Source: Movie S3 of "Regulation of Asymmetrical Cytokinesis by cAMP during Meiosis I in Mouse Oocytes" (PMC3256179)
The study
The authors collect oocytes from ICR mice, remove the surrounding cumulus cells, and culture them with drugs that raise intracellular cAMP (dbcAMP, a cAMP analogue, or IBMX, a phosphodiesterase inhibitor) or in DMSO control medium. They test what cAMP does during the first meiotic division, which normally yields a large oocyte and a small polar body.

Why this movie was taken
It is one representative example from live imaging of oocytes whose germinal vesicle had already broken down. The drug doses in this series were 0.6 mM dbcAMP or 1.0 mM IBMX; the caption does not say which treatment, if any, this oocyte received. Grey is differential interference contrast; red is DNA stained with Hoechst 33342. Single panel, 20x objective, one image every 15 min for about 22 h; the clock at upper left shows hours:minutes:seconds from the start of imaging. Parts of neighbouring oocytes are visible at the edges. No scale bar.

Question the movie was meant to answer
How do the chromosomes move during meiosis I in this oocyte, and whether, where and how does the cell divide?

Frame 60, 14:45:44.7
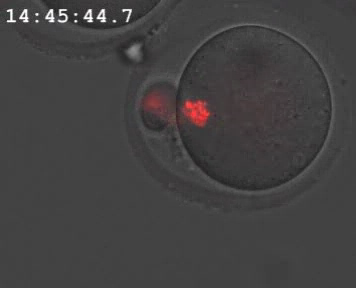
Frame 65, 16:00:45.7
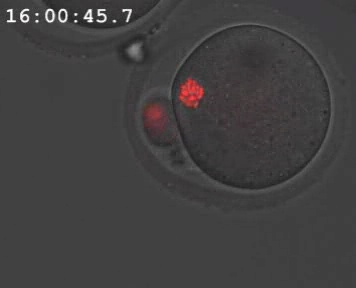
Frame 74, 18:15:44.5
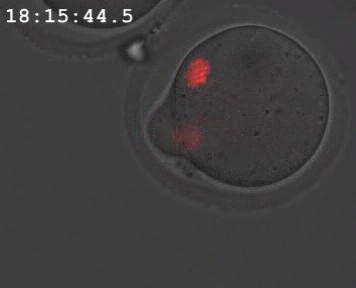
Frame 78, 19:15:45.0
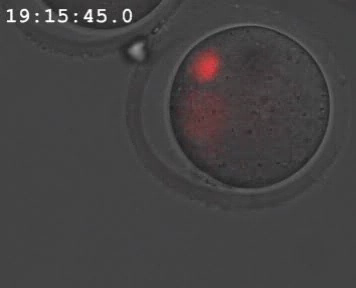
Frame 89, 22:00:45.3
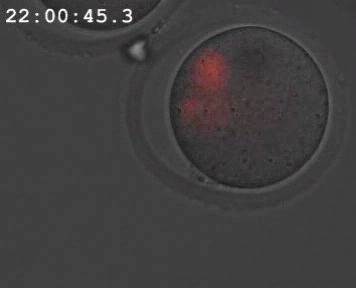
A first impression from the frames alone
The extruded polar body merges back into the oocyte about five hours after it formed. At 18:00 the polar body still has its own outline. At 18:15 one continuous, concave-flanked outline runs from the oocyte over a broad shoulder, and by 18:30 the egg is round with an empty perivitelline space where the body had been. A neck that had stayed open throughout should have let surface tension draw the body back much sooner. The long stable period followed by collapse within one or two intervals therefore suggests a late trigger: reopening of a plugged cytoplasmic bridge, or membrane re-fusion. If real, meiosis I has been undone and the egg could hold both chromosome sets. The membranes are unlabelled, so continuity is inferred from the outline.

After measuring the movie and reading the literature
Polar body merges back hours after forming
About five hours after this one mouse egg budded off its first polar body, the bud abruptly sank back into the egg with its DNA, an event the authors already describe as late failure of the division furrow that usually goes with chromosomes caught in the cleavage plane.

What cannot be tested comes first: the files hold no membrane dye, cytoplasmic tracer or z-stack, so whether the bridge stayed open is inferred.

The event itself is real, in one oocyte. A polar body appears by 13:00 and keeps its own outline until 18:00. At 18:15 egg and polar body share one shouldered outline, and by 18:30 the egg is round with an empty space where the bud had been. Contrast across the contact, 20-26 grey levels for the preceding two hours, drops to 10.6, then the free cortex reads 30-35. The drop is not to background: the interior median is 4.9, so a residual fold at 18:15 is possible. The polar body's DNA moves into the egg over the same frames, which argues against a body that merely rolled out of focus.

The first reader was right about the merge and the pause. The step from a long pause to re-fusion is weaker. Chromatin lay at the neck until about 14:30. In mouse oocytes the severing machinery is still at the bridge at metaphase II, and in other cells chromatin in the canal delays severing and can end in regression. A plugged, unsevered bridge that finally fails explains both the wait and the collapse.

Evidence against that reading: no chromatin link is visible from 14:45 to 18:00, the two DNA sets drift apart in that time, and in the paper 4 of 24 regressions had no lagging chromosomes while many oocytes with lagging divided normally. Lagging chromatin is thus a likely contributor rather than a proven cause.

Merging back of a polar body is seen in 2 of 5 movies (S3, S5), and furrow loss of any kind in 3 of 5 (with S4), always with chromatin in the division plane. S1 and S2 do not merge, but S1 was followed for only 4.5 h and S2's DNA is too faint at cleavage to judge.

The paper reports exactly this. The S3 caption says the furrow regresses 'eventually', Fig 3C shows this oocyte, and Figs 3E, S2E and S3 count regression in 3.7-7.5% of controls against 17-25% of treated oocytes. Polar body retraction is also known in Aurora-impaired mouse oocytes.

What is left is small: the length of the pause, its abrupt end, and the earlier shift of polar-body DNA to the contact zone, each in one oocyte. The last two time labels in Fig 3C also look swapped. This is late cytokinesis failure, already published with this movie.

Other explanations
(a) True severing, then membrane re-fusion: 0.10. For: complete-looking outline for 5 h, no visible chromatin link after frame 60, PB and egg DNA drifting apart. Against: no evidence of severing; normal abscission is probably late in this cell.
(b) PB rolled above or below the egg: 0.05. For: single plane, PB DNA blurred afterwards, residual dark dip at 18:15. Against: continuous shouldered outline, interface contrast halves, no PB shadow over the next 3.75 h.
(c) PB lysis or fragmentation: 0.02. For: dark debris beside the PB. Against: debris present since about frame 56 and persists; smooth outline, no burst of fragments.
(d) Light or Hoechst damage: cannot be separated; may contribute. Regression also occurs in imaged controls (7.5%, 3.7% and 5.5% in three series), and no unimaged comparison of regression was seen. Residual for this and other causes 0.03.

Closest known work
Nearest: PMC3256179 (opened), the same oocyte, event and interpretation. Left over: only the measured 5.0 h pause, the collapse in one to two frames, and the chromatin shift, in one oocyte.
PMC3937256 (opened): mouse oocytes with dominant-negative AURKC begin to extrude PBs, fail cytokinesis and retract them; same outcome, different cause, no delay given in the passages read.
PMC10654508 (opened): normal mouse meiotic midbody; abscission inferred after MII spindle formation; no re-merging in the passages read.
PMC8699595 (opened): somatic review of chromatin bridges, stabilised canals and furrow regression; same mechanism class, different cells.
PMC3878103 (opened) and PMC5268449 (opened): searched for retraction or regression; none found.

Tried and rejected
Egg area or radius gain as proof of merging: below fit scatter, and the contour missed part of the edge. Single-ray interface contrast before frame 66 and at frame 72: the window picked texture or granules, so replaced by nine rays with an interior control; that control softened the claim, because some interior rays at frame 74 reach 13.4, above the interface's 10.6, while the interface median is still above the interior median of 4.9. Red totals after frame 78: the two DNA masses blur together. S2 as a clean no-lagging control: its DNA is too faint at frames 29-30. Literature searches on PB retraction, resorption and re-fusion found no open paper measuring late re-fusion in mouse; title-and-abstract search, so weak evidence of absence.

